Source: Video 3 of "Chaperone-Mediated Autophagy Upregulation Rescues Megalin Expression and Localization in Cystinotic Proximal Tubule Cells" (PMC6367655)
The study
The authors use CRISPR-Cas9 to knock out CTNS, the gene for the lysosomal cystine transporter cystinosin, in HK-2 cells, a human kidney proximal tubule line. They study vesicle trafficking and chaperone-mediated autophagy (CMA) in these cells, and test small molecules described as CMA activators.

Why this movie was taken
It is one of three matching live recordings: wild type (Movie 1), CTNS-knockout (Movie 2) and CTNS-knockout treated with the CMA activator QX77 (Movie 3, this one). Cells were transfected with GFP-Rab11, a reporter for recycling endosomes, shown in grey, and imaged after 48 h by pseudo-TIRF microscopy, which favours signal near the coverslip. QX77 was used at 20 µM; its duration is unclear (72 h in the figure legend, 48 h implied by the movie caption). Single panel; 61 frames over 60 s, about 1 s apart, 200 ms exposure; clock printed in seconds. No scale bar.

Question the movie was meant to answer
How do GFP-Rab11 vesicles behave over one minute in a CTNS-knockout cell treated with QX77, for comparison with the other two conditions?

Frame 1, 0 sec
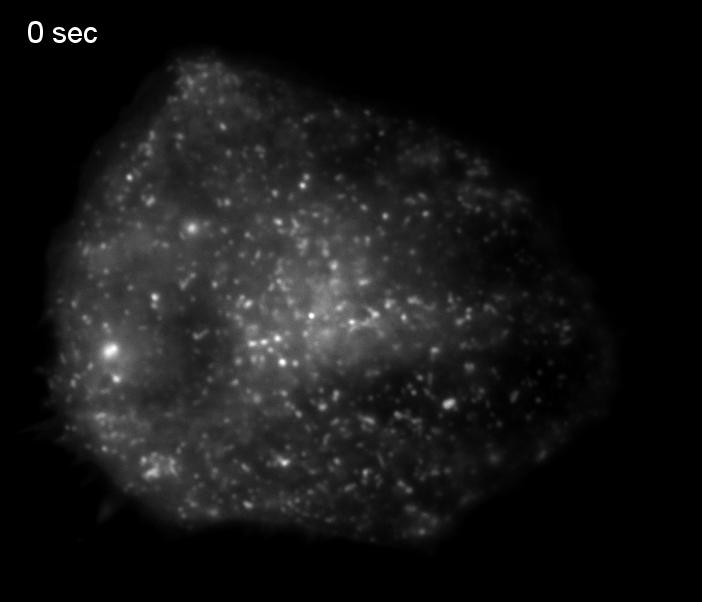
This is a single human proximal tubule cell lacking cystinosin, so its lysosomes cannot export cystine properly, and it has been treated with QX77. GFP-Rab11 marks recycling endosomes. Rab11 is a small GTPase that, when GTP-bound, sits on these membranes and recruits effectors linking them to motors and tethering factors. In polarised kidney epithelium megalin returns to the surface through Rab11 endosomes (PMC4873671). Other work on cystinosin-deficient cells found less megalin at the surface with poor recycling in HK-2 cells (PMC4374958), and the CMA receptor LAMP2A abnormally present on Rab11a vesicles in fibroblasts (PMC4328646). The next minute tests how these carriers move, pause, and arrive at or leave the zone near the coverslip.

At the start, the cell holds a large, widely dispersed carrier population: about 500 distinct Rab11 puncta reach from the middle to the margins, with clusters at several edges. Some carriers are short rods or chains, probably tubular endosomes or neighbours sharing a track. A diffuse central glow probably combines the deeper pericentriolar recycling compartment with cytosolic GFP-Rab11, and the dimmer area beside it may be the nucleus. A few much larger, brighter bodies could be enlarged endosomes or tight clusters. A single frame cannot reveal motility, nor can it show whether QX77 caused this dispersal.

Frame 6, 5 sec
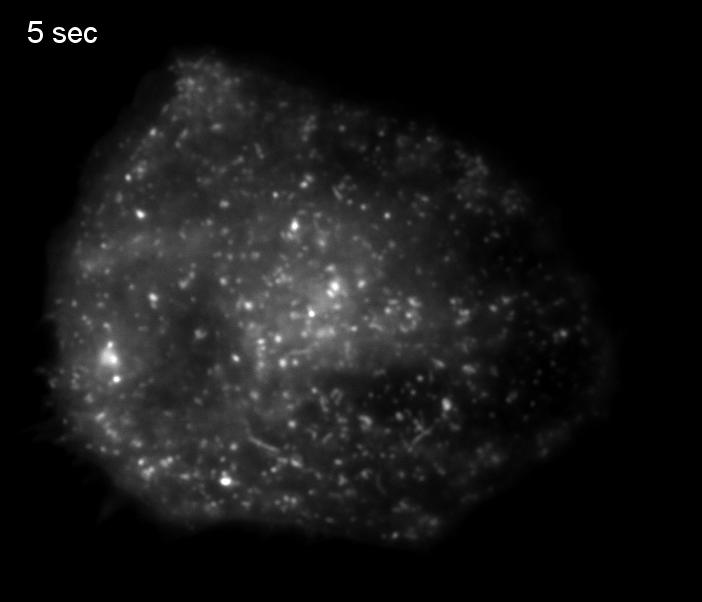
The recycling system is highly mobile but mixed: within five seconds many small carriers have changed position, while others, such as a bright punctum in the central region, hold their place and are probably tethered or waiting for a motor. The largest store, at the left margin, swells within the first second: its signal rises by about 40% and spreads into a soft halo, then declines to near its starting level by 5 s. Membrane gathering there, or rising toward the coverslip from deeper cytoplasm, would explain this; the halo alone is not evidence of release.

Membrane is also being drawn into tubules. A long, slightly curved Rab11 tubule appears in the lower part of the cell in the last second, with shorter ones centrally and to its right. Recycling endosomes are known to form such tubules when motors pull them along microtubules. It looks too long to be one vesicle smeared during a 200 ms exposure, but it may have slid in from deeper cytoplasm rather than grown here.

Other large carriers come and go. One in the upper left fades by about 3 s, while another brightens near the lower edge between 3 and 4 s. Movement in depth could explain both. QX77's contribution remains untested here.

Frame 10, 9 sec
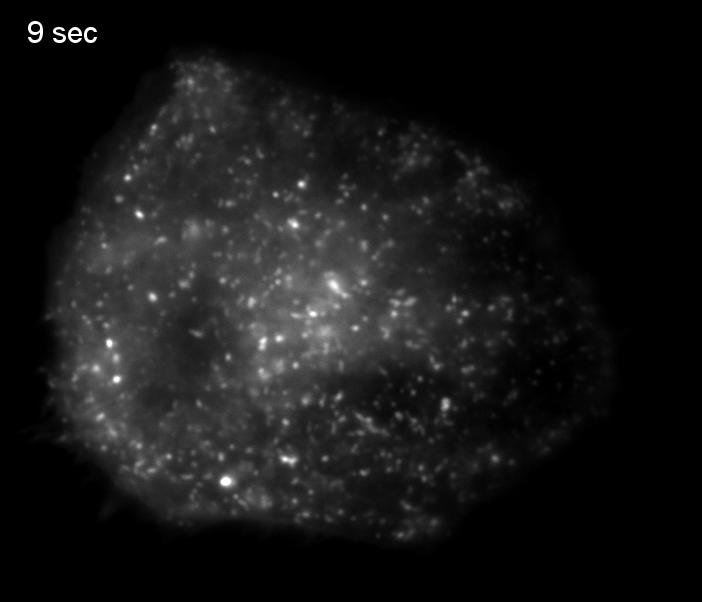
The recycling system keeps remodelling its larger carriers within seconds. At the left margin, the big Rab11 body weakens at 6 s and is gone by 7 s, leaving separate small carriers and a hazy patch on its outer side. Two of these carriers were already at its upper and lower borders. The patch sharpens into a bright carrier at 8 s, as membrane moving into the near-coverslip zone would. The body may have broken into smaller carriers, but only part of its signal remains nearby, so some membrane probably moved away from the coverslip. Fusion with the plasma membrane is not shown.

The long tubule is gone by 6 s, so it stayed near the coverslip for only about a second. It probably slid away along its track or broke up. Short rods and chains keep forming elsewhere, and a bright central carrier becomes elongated by 9 s, perhaps as a motor pulls on it. By contrast, the brightest body near the lower edge barely moves, suggesting tethering or confinement.

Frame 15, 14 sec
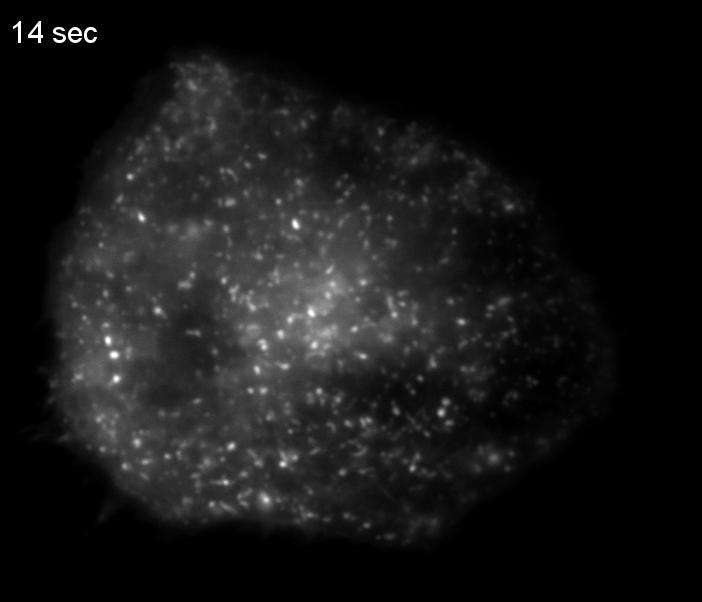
A large Rab11 body is dismantled within about two seconds, so the recycling system can rapidly disperse a stable store. The brightest body near the lower edge stays compact through 10 s, becomes lobed at 11 s, and by 12 s only a much smaller carrier remains at its place, with short rods nearby at 13 to 14 s. Lobing before the loss, without obvious blurring, suggests membrane fission or a tight cluster coming apart, probably pulled by motors. However, less than half of the signal lost between 11 and 12 s reappears around the site, so much of the membrane must also have travelled away, moved deeper or, less surely, partly fused with the surface; no spreading signal is seen. The earlier suggestion of tethering therefore holds only until about 10 s.

Nearby, a diffuse patch sharpens into a new bright body by 14 s, probably as membrane nears the coverslip or gathers there. A curved tubule near the lower edge lasts about a second, while three bodies at the left margin barely move, so long-lived docking or confinement coexists with rapid remodelling.

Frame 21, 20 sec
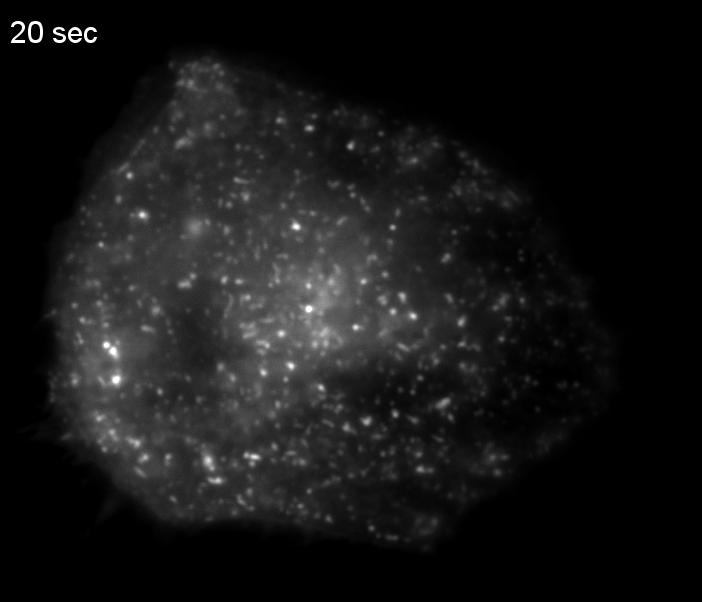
The recycling system now shows carriers gathering as well as leaving. At the left margin, a second Rab11 carrier appears against the lowest of the three long-lived bodies at 16 s, is distinct at 17 s, and by 20 s the pair reads as one brighter, compact body. Homotypic endosome fusion would explain this, but tight docking below the resolution limit would look the same. The two bodies above it also draw closer without joining.

The body that sharpened near the lower edge by 14 s does not last: from 15 to 17 s it broadens into haze while keeping most of its signal, with a few sharp carriers beside it, and it is gone at 18 s. This mirrors its arrival as a haze that sharpened, so a trip toward the coverslip and back is the simplest explanation, with some budding possible. It therefore does not clearly repeat the lobing and disassembly seen at 11 to 12 s. Nearby, a horizontal tubule or chain spans 18 to 19 s, then leaves a short rod, and thin curved tubules line the edge of the possible nucleus. The bright central punctum stays put, probably tethered.

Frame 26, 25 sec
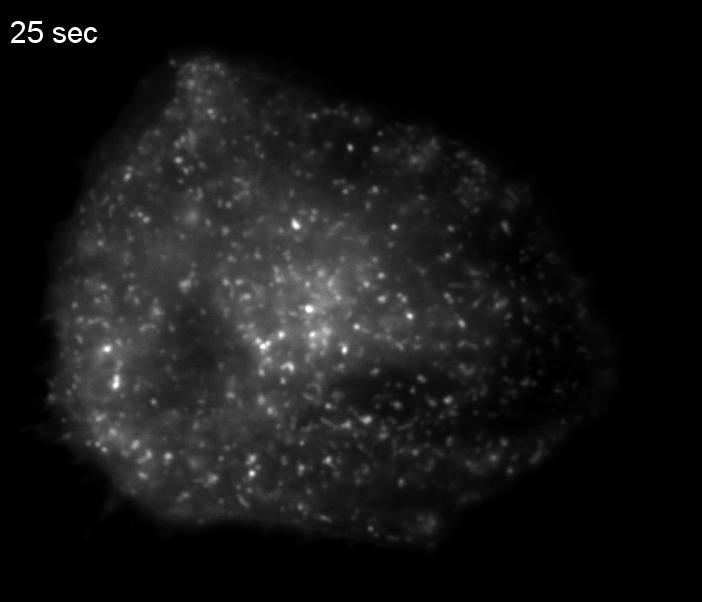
The recycling system loosens one of its long-lived stores at the left margin. The lowest Rab11 body, which had looked like one unit at 20 s, stretches at 21 s and shows two parts by 22 s. This weakens the earlier suggestion of homotypic fusion and favours two docked carriers, although a fused endosome dividing again is possible. Above it, the inner member of the upper pair fades between 23 and 24 s, while small carriers form a line between the two sites. The line curves along one side of a round area with little Rab11 signal, and the stores sit at its border. The carriers may therefore be strung around a larger organelle there, or passing along a track beside it; no single carrier can be followed across.

Elsewhere, carriers gather along the central side of the possible nucleus, forming a bright, irregular cluster by 25 s, perhaps where microtubules converge. The bright body near the lower edge fades by about 23 s. The central punctum still holds its place, so stable tethering persists beside rapid exchange.

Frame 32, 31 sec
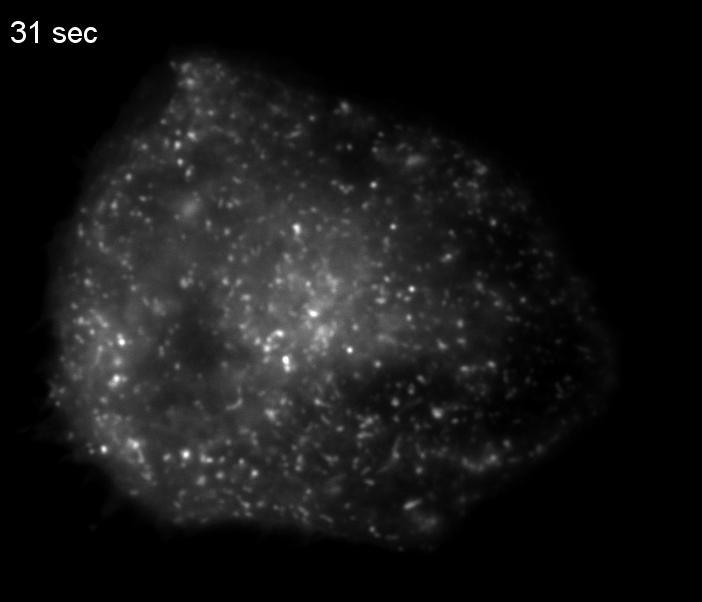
The recycling system condenses membrane beside the possible nucleus, then starts drawing it out again. On the central side, an arc-shaped Rab11 carrier shortens into a compact bright body between 26 and 27 s, holds together for several seconds, and by 31 s has a tail or an adjoining carrier. A tubule retracting or rounding up would fit, as would carriers crowding together below the resolution limit; a new motor pull could explain the late tail.

Near the lower left margin, another body brightens at 26 to 28 s, then dims and by 31 s sits at the end of a curved chain, consistent with tubulation. Thin tubules in the lower cytoplasm at 26 s are largely replaced by puncta at 27 s, through fission or by leaving the near-coverslip zone. Both left-margin sites persist around the round, Rab11-poor area, with small carriers and a short curved tubule on its sides by 31 s. The central punctum becomes slightly elongated at 31 s but stays bright and in place, so its tether appears to hold.

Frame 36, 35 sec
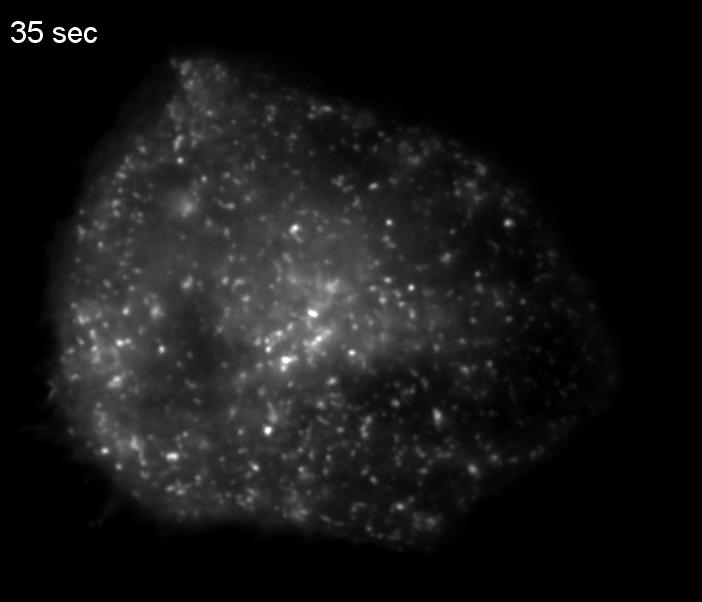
The recycling system repeatedly tubulates and shifts membrane over distances visible within a second. The bright Rab11 body beside the possible nucleus throws out a straight tubule at 33 s, pointing toward the central glow. The tubule is gone by 34 s, when rods lie nearby at a similar angle, and a stub reappears at 35 s. Motor pulling along parallel microtubules would explain this, with the tubule retracting or splitting; which one cannot be told.

Below, a faint patch becomes a compact body by 33 s, stretches at 34 s, then moves abruptly toward the lower margin, leaving a faint trail, probably a motor-driven run. Near the lower left margin, another body creeps steadily outward until it meets a nearly stationary small carrier; by 35 s they read as one, through docking or fusion.

At the left margin, Rab11 signal now outlines a complete ring, visible from 33 s and clearest at 35 s, about three times as wide as a small punctum. It lies where carriers bordered a dark round area, so it is probably an enlarged endosome with Rab11 on its limiting membrane, or another organelle wrapped by Rab11 membranes. Both bright left-margin sites persist beside it. The central punctum stays bright in place.

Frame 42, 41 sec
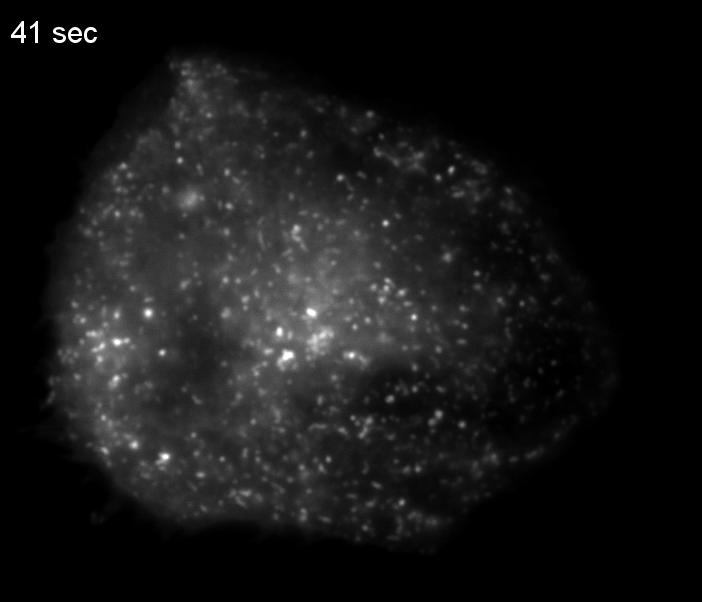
The recycling system again trades stable stores for smaller carriers while gathering membrane elsewhere. The body that ran toward the lower margin stretches at 36 s, becomes irregular and dim at 37 s, and is gone as a unit by 38 s, when fine rods lie nearby. Like the loss at 11 to 12 s, it follows a change of shape, which fits motor-driven fission, although some of its membrane may have moved deeper.

Near the lower left margin, the joined pair rounds into one compact body at 37 s, as fusion would predict, but is lobed at 38 s and has a smaller carrier beside it at 39 s. Fusion followed by budding, or two docked carriers shifting, would both fit.

At the left margin, the Rab11 ring persists, and from 39 s carriers stack against its outer side, perhaps docking on it or delivering membrane to it. Beside the possible nucleus, the separate rods give way to fewer, brighter clumps, probably through crowding or fusion. On its outer side, a patch that faded by 37 s sharpens into a bright body by 41 s, perhaps returning toward the coverslip. The central punctum remains in place.

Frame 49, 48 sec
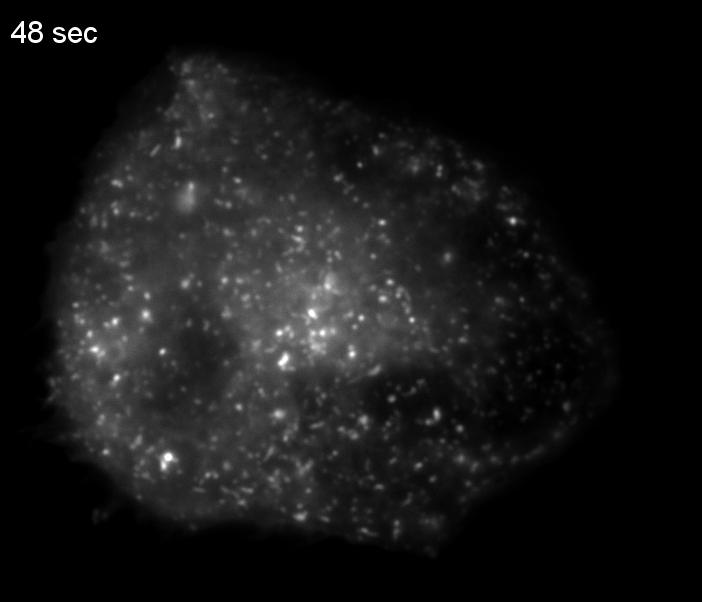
The recycling system can scatter and regather a store within seconds, so losing a body's compact shape need not mean its membrane has been dispatched. Near the lower left margin, the lobed Rab11 body loosens into dimmer pieces at 42 s, is bright and compact again at 43 s, stretches by 46 to 47 s, and is round with a short tail at 48 s. Carriers clustering on shared tracks, pulled by opposing motors, would explain this more easily than repeated full fission and fusion, though movement in depth could contribute. This tempers the earlier reading of shape change followed by loss as fission. Beside the possible nucleus, a clump likewise separates and is a short rod by 47 s.

At the left margin, bright carriers crowd the outer side of the Rab11 ring throughout, so this organelle is probably a gathering site. Toward the opposite margin, a bright carrier appears at 42 s and stays through 48 s, consistent with arrival and docking without visible release. The large diffuse upper-left body elongates, with a sharper carrier at its tip by 46 to 48 s, through budding or chance overlap. The central punctum persists.

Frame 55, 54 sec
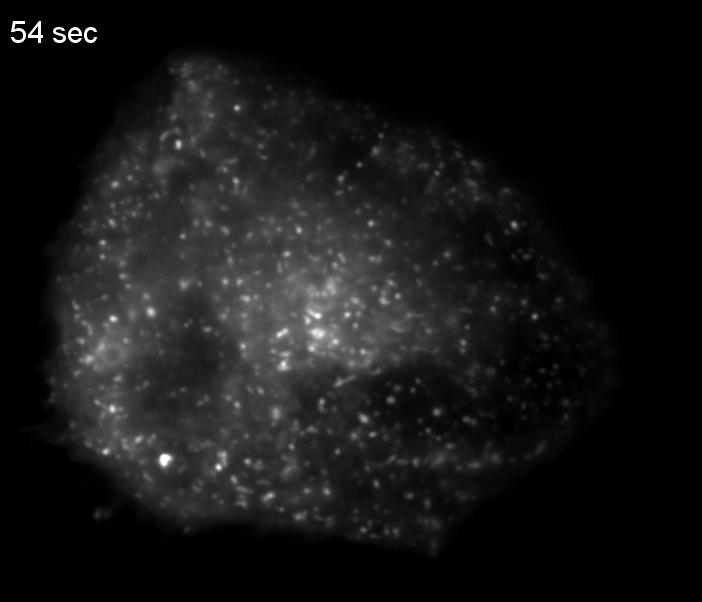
The recycling system loosens two of its more durable central stores while compacting a third. The central punctum, compact until 52 s, stretches into a rod at 53 s and by 54 s has lost about a quarter of its signal, with a separate small carrier beside it. Motor pulling may be drawing membrane off it, but a bright core remains, so its tether has not clearly given way. The clump beside the possible nucleus, a rod at 52 s, likewise separates into small puncta. By contrast, the body near the lower left margin draws in its tail and stays compact through 54 s, supporting repeated regathering there.

The diffuse upper-left body fades gradually without fragmenting, which favours sinking away from the coverslip over fission; the sharp carrier at its tip was probably chance overlap. The left-margin ring persists, now with fewer bright carriers crowding its outer side, so its outline is plainer. Below the central glow, one thin tubule, faint at 49 s and clear from 50 s, holds nearly the same position and angle through 54 s, so it is probably attached to a fixed track rather than repeatedly remade.

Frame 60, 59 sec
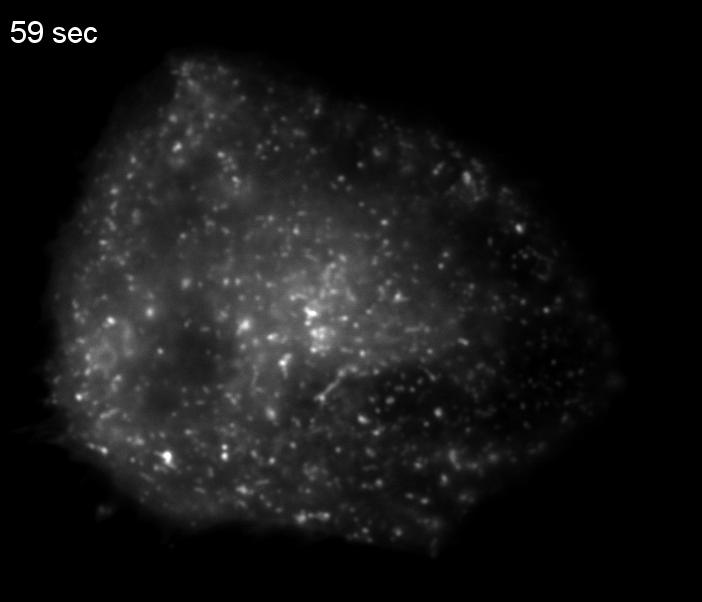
The recycling system reaches out with a longer-lasting tubule and regathers a central store. Below the central glow, the Rab11 tubule present since 50 s holds its place through 58 s, its free end brightening. By 59 s that end has advanced by about three puncta-widths and meets a small bright carrier that had sat there since 53 s. A motor pulling the tubule along a microtubule would explain this, and contact could allow exchange, though overlap alone would look the same. Unlike the one-second tubules seen earlier, this one has lasted about nine seconds.

Near the lower left margin, the bright body stretches, bends and keeps a tail without dispersing, so pulling does not necessarily lead to fission. Its neighbour, compact at 57 s, elongates at 58 s and reads as two aligned puncta at 59 s, consistent with fission or two docked carriers separating.

The central punctum is weakest at 55 s, at about half its earlier signal, and is bright and compact again by 57 s, so membrane returned to the site or its carriers regathered. Beside the possible nucleus, thin tubules at 57 to 58 s give way to one bright body at 59 s. The left-margin ring persists.

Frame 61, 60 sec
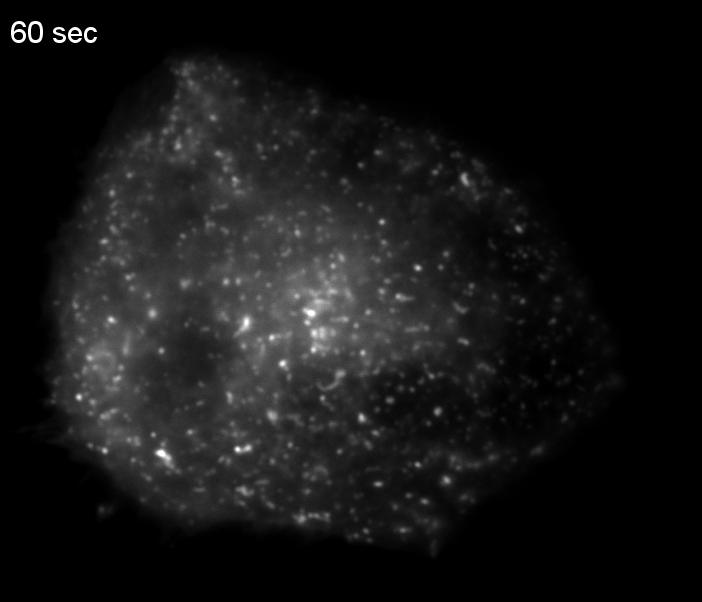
The recycling system ends the minute still remodelling, with its newest tubule withdrawing. Below the central glow, the long Rab11 tubule becomes a short, bulb-ended hook within a second, while the small carrier it had reached stays in place at its usual brightness. The tubule therefore probably touched that carrier and recoiled, leaving no detectable membrane behind, though part of it could have left the near-coverslip zone; the separate carrier is not evidence of fission.

Near the lower left margin, the two aligned puncta are replaced by a similarly bright pair slightly further inward, lying at right angles to the first. If these are the same carriers, they moved and turned together, which weakens my earlier reading of fission or separation and favours a linked pair. The neighbouring bright body stretches without dispersing, and the body that gathered beside the possible nucleus draws out a longer, tapered tail, probably under motor pull.

The bright central body and left-margin ring persist. Motility therefore continues beside stable stores, but this movie alone cannot attribute that to QX77.

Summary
Rab11 marks recycling endosomes and recruits effectors that link them to motors and tethers. In this QX77-treated cell lacking cystinosin, about 500 GFP-Rab11 carriers stayed spread from the central glow to the margins from 0 to 60 s, while individual carriers shifted within seconds. Tubules appeared from 5 s, probably drawn out by motors along microtubules; most lasted about a second, but one below the central glow lasted from 50 to 59 s, reached a stationary carrier at 59 s and shrank to a hook by 60 s. Larger stores turned over too: a bright body near the lower edge became lobed at 11 s and was lost by 12 s, and a compact body beside the possible nucleus formed at 26 to 27 s and threw out a tubule at 33 s. Near the lower left margin, a body scattered at 42 s and was compact again at 43 s, so loss of shape need not mean fission. A central store lost about half its signal by 55 s and recovered by 57 s. A ring of Rab11 signal at the left margin was visible from 33 s. Some fading reflects movement in depth, most clearly near the lower edge from 15 to 18 s.

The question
In this treated knockout cell, GFP-Rab11 vesicles are numerous, dispersed and mostly motile, while a few sites persist for most of the minute. Only about 28% of puncta still had a punctum at the same place 5 s later, and 13% after 20 s. In the matching movies, corrected for drift, the values were 44% and 24% in the wild-type cell and 82% and 66% in the untreated knockout cell, whose carriers mostly stay put. The treated cell is thus far more dynamic than the untreated knockout, and somewhat more so than wild type. This fits QX77 restoring Rab11 motility, but each condition is one cell, and differences in cell shape or focal depth could contribute, so cause is not established. Frames 1 s apart make fast carriers hard to follow; speeds and run lengths were not measured, and no surface fusion was demonstrated.

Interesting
The central Rab11 site persists, with a bright body there at 0, 14, 31, 48 and 60 s despite loosening at 53 to 55 s. It could be a fixed docking site that successive carriers occupy, or one tethered endosome. Persistence is fairly certain; identity is not. Photobleaching the site would show whether new carriers refill it, and microtubule or centrosome markers would show what anchors it.

A ring of Rab11 signal, about three puncta wide, lies at the left margin from 33 to 60 s, and carriers crowd its outer side from 39 to 49 s. A dark round area bordered by carriers lies there earlier, from about 16 s, and is probably the same structure. It could be an enlarged endosome, or Rab11 membranes around another organelle such as a lysosome. Confidence is high that it is real and low about which it is. LAMP1 or EEA1 co-imaging in three dimensions would test this.

Stores scatter and regather near the lower left margin, clearest at 42 to 48 s. Opposing motors could pull clustered carriers reversibly. Confidence is moderate, because depth changes could mimic it. Faster volumetric imaging with dynein or kinesin inhibition would help decide.

